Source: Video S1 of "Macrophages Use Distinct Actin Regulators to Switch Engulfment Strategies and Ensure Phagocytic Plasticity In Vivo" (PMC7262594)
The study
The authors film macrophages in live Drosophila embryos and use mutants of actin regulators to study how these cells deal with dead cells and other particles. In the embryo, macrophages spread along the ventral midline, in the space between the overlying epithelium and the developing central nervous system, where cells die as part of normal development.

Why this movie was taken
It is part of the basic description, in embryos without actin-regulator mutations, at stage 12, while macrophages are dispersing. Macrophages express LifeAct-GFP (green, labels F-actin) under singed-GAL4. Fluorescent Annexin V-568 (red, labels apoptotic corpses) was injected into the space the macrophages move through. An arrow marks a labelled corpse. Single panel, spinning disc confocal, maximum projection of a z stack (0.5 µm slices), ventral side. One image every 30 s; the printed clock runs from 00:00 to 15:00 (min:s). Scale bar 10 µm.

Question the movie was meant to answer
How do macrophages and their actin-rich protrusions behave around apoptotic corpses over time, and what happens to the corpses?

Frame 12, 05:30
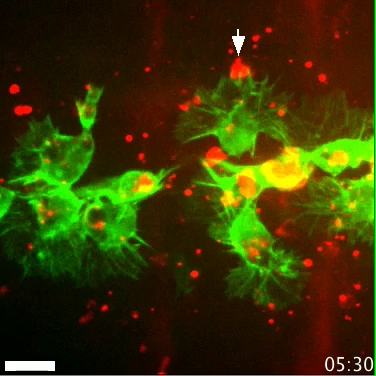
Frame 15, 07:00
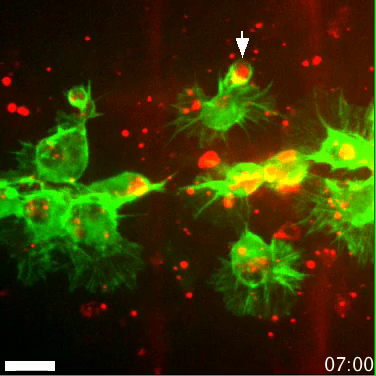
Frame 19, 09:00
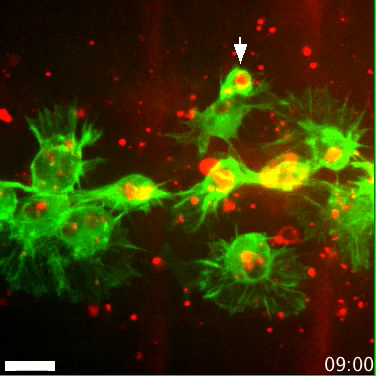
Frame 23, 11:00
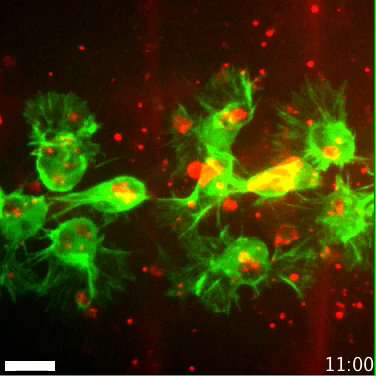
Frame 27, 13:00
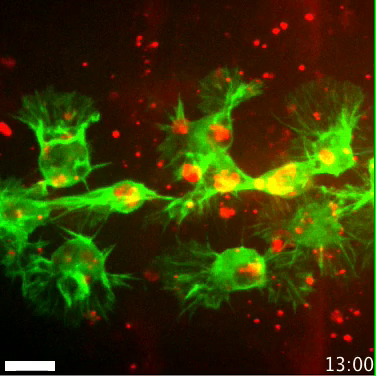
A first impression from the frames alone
Hollow corpses seem to become compact spots when a macrophage lamella reaches them. Seen: the first corpse keeps a thin Annexin rim and dark centre until about 05:00. When the spreading lamella arrives at about 05:30-06:00, the ring is replaced by a few compact labelled spots. The second stays hollow until about 12:00, then appears as solid spots by 12:30-13:00 as a neighbouring lamella approaches. No actin cup is obvious in either case. Inference: macrophages may burst, compress or nibble fluid-filled corpses or blebs at first touch, which would be a clearance route without a classical cup. The notes treat hollow corpses as static and do not link the two cases. Drift in depth or overlap of separate particles in the projection could mimic this.

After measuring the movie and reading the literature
One hollow corpse breaks up, then looks round
In a fly embryo, one of two hollow fluorescent dead-cell bodies turned within 30 seconds into a few bright spots while a macrophage's thin sheet lay over it and was replaced by a round body about four minutes later, but the other kept its shape, and it is untested whether the macrophage caused the change.

Macrophages in the fly embryo crawl over dead-cell fragments, some of which look like hollow, Annexin-rimmed spheres. The first reader proposed that these become compact spots when a macrophage's sheet first touches them, perhaps by bursting, compression or nibbling. The change occurs in one of the two bodies offered. The tests that would show its cause, single optical slices and a corpse-membrane marker, cannot be run on this movie.

The first body is a ring about 4 µm across for eleven frames, with a bright patch on its rim. Between 05:00 and 05:30 the dark centre vanishes. Over two frames the share of signal in bright pixels rises from 0.39 to 0.81 while the total holds, steps about twice the largest seen in three baseline series. The spots stay spread over a similar footprint. This is not first touch: actin overlaps the intact ring for one or two frames beforehand.

The first reader missed the next step. At 09:30, in one interval, the spots are replaced by a round, filled body about 3.7 µm across, as local actin falls. It is still there at 15:00. Steady signal argues against progressive nibbling.

The second body keeps a visible rim to the last frame while actin over it rises about fourfold from its minimum; only a patch already present brightens. Elsewhere, a hollow ring in mmc9 is carried inward whole, and Figure S1G shows another gripped intact in a mutant embryo. So contact does not generally collapse hollow corpses.

My preferred reading, at about 40%, is that one soft body was distorted under actin protrusions and later rounded up. That ring, spots and disc are one object is inferred, and my own check weakened it: a fifth of labelled bodies in this movie share that total signal, and the largest position step in the track falls exactly when the ring vanishes. A different corpse, or rotation in the projection, is nearly as likely. Actin overlap without distortion, in ring 2 and in the later disc, also counts against a simple force account.

The paper does not mention the event, though Figure 1A shows the spots beside the magnified macrophage. The nearest published result is in cultured mouse macrophages, where soft beads are squeezed and then 'pop' free, regaining their shape. What is left as new is at most one possible example on a natural corpse in a living embryo. It needs unprojected slices, faster imaging and more hollow corpses, touched and untouched.

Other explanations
1. Depth, rotation, overlap in projection, or a different corpse at either step (about 35%). For: maximum projections throughout; single-interval changes; 6.6 px step at 11->12 and weak identity by total; in mmc9 rings and puncta over one macrophage alternate. Against: no global shift; all spots go as the disc appears.
2. Rupture of a bleb into patches, later gathered into one body or compartment (about 15%). For: thin rim lost within 30 s; later body filled. Against: no loss of total signal. Filling needs no macrophage: the untouched right-hand ring in mmc9 also looks filled by the end, though a depth change could mimic that.
3. Nibbling as clearance without a cup (about 5%). Against: no progressive signal loss; a body is still whole at the flank at 15:00.
4. Ordinary cup or phagosome too faint to resolve (about 5%). For: actin surrounds the disc in projection from frame 22. Against: no closed bright actin ring in frames 11-19.

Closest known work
PMC8585483 (opened, passages read): nearest. Mouse macrophages squeeze soft hydrogel targets; about 14% of events are attempted partial eating and about 24% 'popping', sudden release with return to a round shape. Same: distortion then sudden rounding. Differs: antibody-coated beads in culture, dumbbell shapes, 3D imaging. Left as new: at most one possible example on a natural corpse in an embryo.
PMC12716991 (opened, passages read): low target tension favours nibbling, including of hollow lipid vesicles. Differs: in vitro, mostly antibody-coated; apoptotic cells are stiffer and nibbled less.
PMC7612538 (opened, passages read): several macrophages often needed to clear one fragmenting corpse in fly embryos; no ring collapse or recovery in the passages read.
PMC10952863 (opened, passages read): review; passages found do not describe it.
PMC7262594 (opened, source): not reported.

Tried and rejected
Ring-template fitting gave false high scores on separate spots after frame 12; replaced by enclosed hole, bright share and convex area. The hole measure misses ring 1 once (frame 8), so it is read as a run. Tracking of two touching rings in mmc9 merged, so that engulfed ring is judged from images. The arrowed corpse is rejected as a baseline: the printed arrow enters its window, and its area change reaches 0.585. Total-signal matching as proof of identity is rejected: 78 of 365 detections match within 10%. Splitting of one spot at frames 13-14 is favoured by equal bright areas (111 v 108 px), but a faint patch at frame 12 leaves it open. mmc9 has 17 distinct time points in 64 frames. Searches 20-22, 27, 28 and 35 found no report of this event.

